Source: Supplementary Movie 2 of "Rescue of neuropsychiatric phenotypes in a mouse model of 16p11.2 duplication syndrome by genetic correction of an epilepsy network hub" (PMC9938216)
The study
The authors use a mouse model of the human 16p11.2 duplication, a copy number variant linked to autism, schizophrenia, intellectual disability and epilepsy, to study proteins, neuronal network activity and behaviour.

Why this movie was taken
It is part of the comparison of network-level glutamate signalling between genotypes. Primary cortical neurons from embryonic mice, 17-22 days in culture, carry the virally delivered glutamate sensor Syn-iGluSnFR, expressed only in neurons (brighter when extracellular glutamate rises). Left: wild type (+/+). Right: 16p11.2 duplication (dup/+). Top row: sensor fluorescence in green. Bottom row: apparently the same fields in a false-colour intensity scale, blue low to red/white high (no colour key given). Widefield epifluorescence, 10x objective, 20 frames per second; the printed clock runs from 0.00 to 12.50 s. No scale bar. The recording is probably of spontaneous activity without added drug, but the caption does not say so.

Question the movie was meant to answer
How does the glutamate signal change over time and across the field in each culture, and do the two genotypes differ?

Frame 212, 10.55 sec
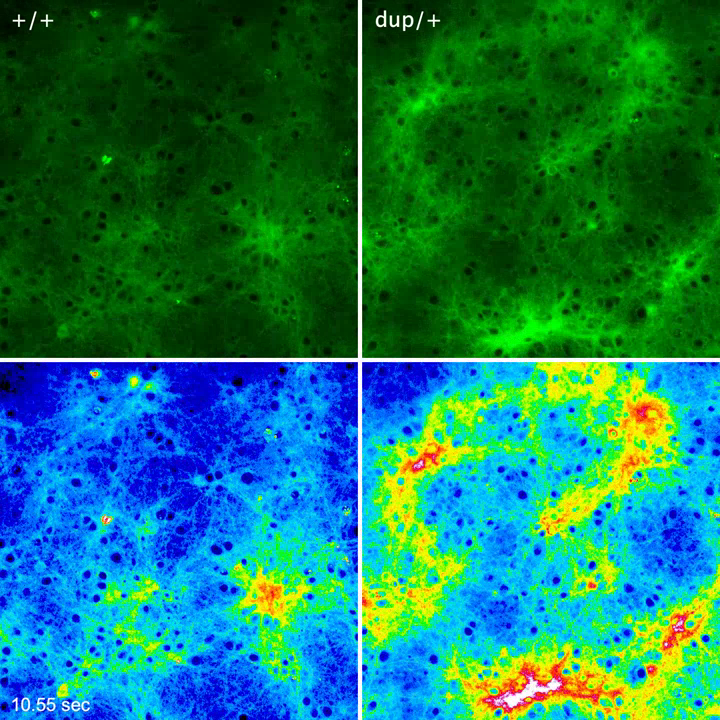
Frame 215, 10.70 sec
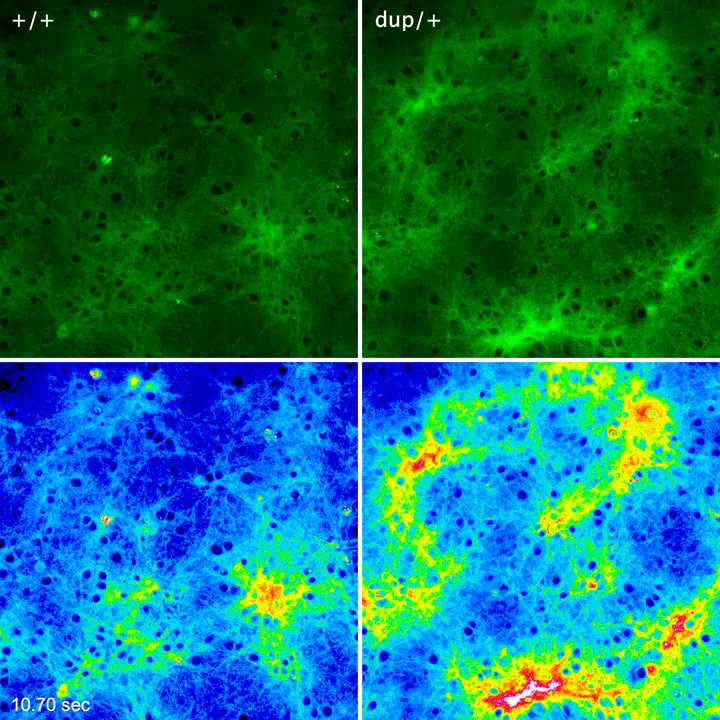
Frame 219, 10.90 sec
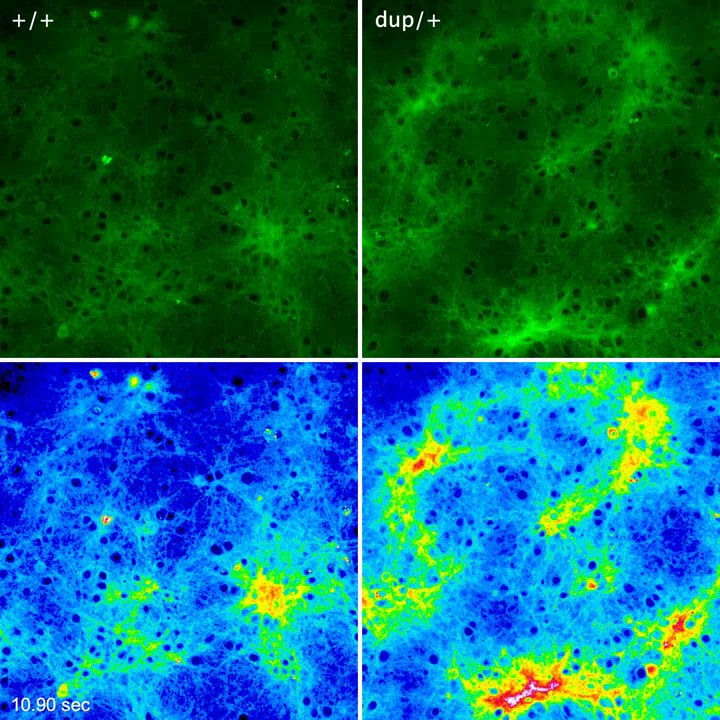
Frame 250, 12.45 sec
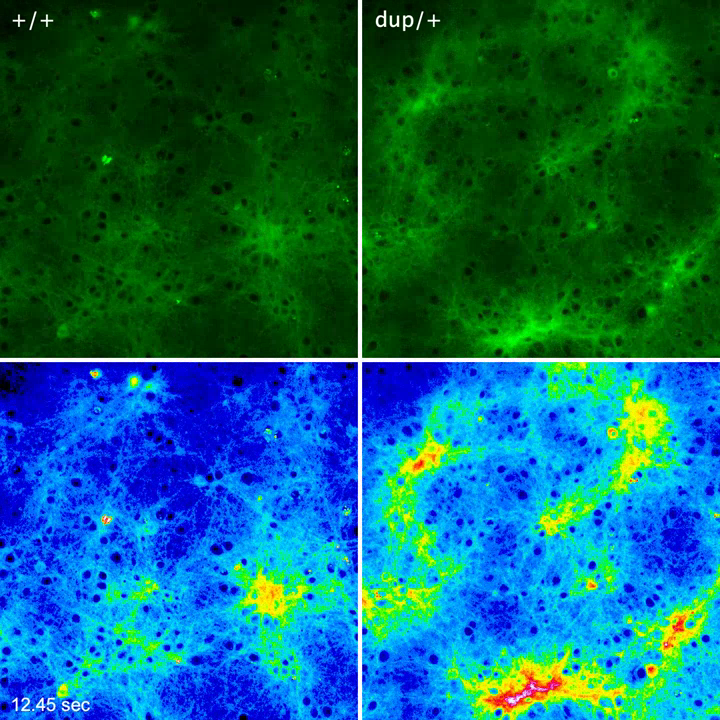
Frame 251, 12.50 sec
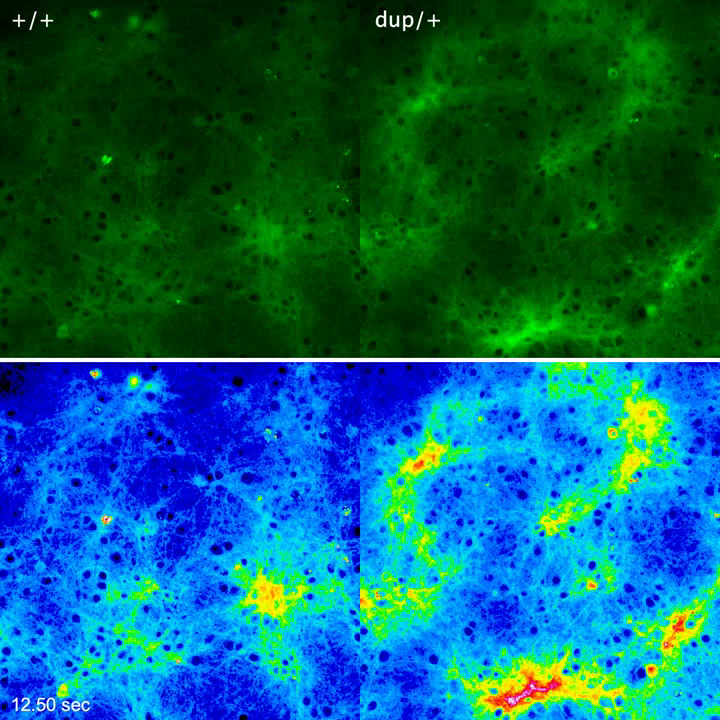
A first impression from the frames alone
Field-wide rebounds during the dup/+ tail look like small after-bursts. Seen: signal reaches a low near 11.10 s, climbs within about 0.2 s to nearly 30% of the burst's rise, and lifts again weakly around 11.90 to 12.10 s. A rise cannot come from slow uptake or sensor unbinding, so new release must occur. The roughly 0.8 s spacing resembles series of discharges reported in other cortical cultures and attributed to facilitation outlasting depression (PMC3795681). Wild type shows none after its own large burst. Inference: dup/+ enters a re-excitable state before its glutamate has cleared, a reverberating burst rather than one discharge. The second rebound is weak and less certain.

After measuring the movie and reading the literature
One mutant culture's glutamate burst has three after-pulses
After the single large burst filmed in one culture with the extra chromosome segment, glutamate signal rose again in three weak, field-wide pulses about 0.4 seconds apart, a kind of repeated network discharge already known in cultured neurons and visible, unremarked, in the paper's own traces.

Spikes were not recorded and there is one large burst per genotype, so neither the cause of the rebounds nor a genotype difference can be tested here. What can be tested is whether glutamate signal really rises again after the duplication culture's burst. It does: 1 of 1 large duplication bursts, 0 of 1 wild-type.

The green row is a poor witness. Compression leaves most blocks unrefreshed in the tail, and there the lift is only 1% of the burst; the reader's '30%' is the level reached, not its size. The false-colour row keeps updating. It shows three lifts, with onsets at 11.15, 11.55 and 11.95 s, worth about 9%, 2% and 5% of the burst. The spacing is 0.4 s, not 0.8 s. Undecoded colours and an independently trained map agree. In duplication cells 64, 61 and 64 of 64 tiles rise; in wild type 0, 1 and 6.

A flickering lamp would brighten everything in proportion. Instead, regions that answered the earlier small event most strongly lifted at least twice as much as weak responders, at every rebound, and the darkest corner hardly moved. Against this, even weak responders lifted by 3.6% at the first rebound, which widefield haze may explain but does not exclude a small shared component. The signal had been falling with a time constant near 0.26 s, then stayed near 0.2 dF/F0 for over a second. Renewed release is the simplest reading. Onsets within the same frame across the field favour weak network re-discharge over steady leakage; that step is inference, helped by the paper's tetrodotoxin trace.

Several facts speak against a duplication-specific failure to stop. The duplication burst is twice as large. Wild-type calcium events also have multiple peaks (Fig. 2). Glutamate event half-width is unchanged (Fig. 5e), and duplication slice calcium peaks are shorter. In the slice movie 0 of 6 duplication events rebound, a weak test.

The paper does not discuss after-bursts, but Fig. 5b plots trailing peaks on two of three large duplication events, with none obvious on the others' large events at that resolution. Elsewhere, fragmented bursts in patient-derived neurons and discharge series in cortical cultures are established. I found none reported for 16p11.2 duplication in a limited search.

So this is a real but modest new example of a known behaviour. Counting trailing peaks per large event, matched for amplitude, in the existing four-minute recordings would test genotype.

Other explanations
Compression artefact (about 3%): explains the flat green tail and the last-frame drop; does not explain three field-wide lifts in the continuously updated false-colour row, absent in WT.
Lamp or exposure flicker in the dup recording (about 5%): WT is a separate field and probably a separate recording, so it is no lamp control. Against flicker: lift doubles or more from weak to strong responders and the darkest corner hardly moves (37.8 -> 37.9) though the burst raised it to 51.7. For flicker: even the weakest responders lift by 3.6%, the onset is simultaneous everywhere, and lift also scales with baseline brightness (regression coefficient 0.042). Widefield haze and brighter labelling could give that too.
Focus or movement (about 3%): measured shift 0 px and fine contrast changes of at most 2% across lifts; weak, because the same measure gave a meaningless shift across the burst itself.
Asynchronous release or slow uptake alone (about 15%): may hold up the plateau but should not give three abrupt, simultaneous onsets.
Genotype-specific re-excitable state: about 15%, untested.

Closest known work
Nearest: PMC11589196 (opened): fragmented network bursts on electrode arrays in patient-derived neurons of several neurodevelopmental disorders, explained by depression with asynchronous release, NMDA current or facilitation. Same: a network burst broken into several peaks. Differs: human cells, other disorders, spikes rather than glutamate.
PMC3795681 (opened): excitatory cortical cultures (GABA-A blocked); whole-network discharges in series about 1 s apart, modelled by facilitation outlasting depression. Differs: no glutamate imaging; here 0.4 s apart on an uncleared tail.
PMC4446271 (opened): hippocampal microcultures reverberate 1-4 s after one spike. Differs in readout.
PMC5802926 (opened): superbursts of short bursts 100-150 ms apart; faster and far longer.
PMC4826441 (opened): PRRT2 loss impairs synchronous release and raises the asynchronous/synchronous ratio; passages read do not test extra PRRT2 copies.
PMC9576700 (opened for reverberation terms, no match). PMC8131375 (not opened): 16p11.2 iPSC dopaminergic networks.
Left as new: only seeing such fragments directly as glutamate, in one 16p11.2 duplication culture.

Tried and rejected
Green-row traces as a measure of tail height or lift: rejected, blocks stick and both tails are inflated; WT bright tail near 15% in green is about 2% in false colour. First hue decoding ran out of memory; replaced by nearest-neighbour decoding, a decoding-free index and an independently trained map. Matching the movie to the first dup event of Fig. 5b (0.80 vs about 0.76): not accepted, because the figure has a small event just before it that the movie lacks. Travelling front: none; the four quadrants rise in the same frame. Image registration as a movement test: its large-burst comparison failed, so given little weight.

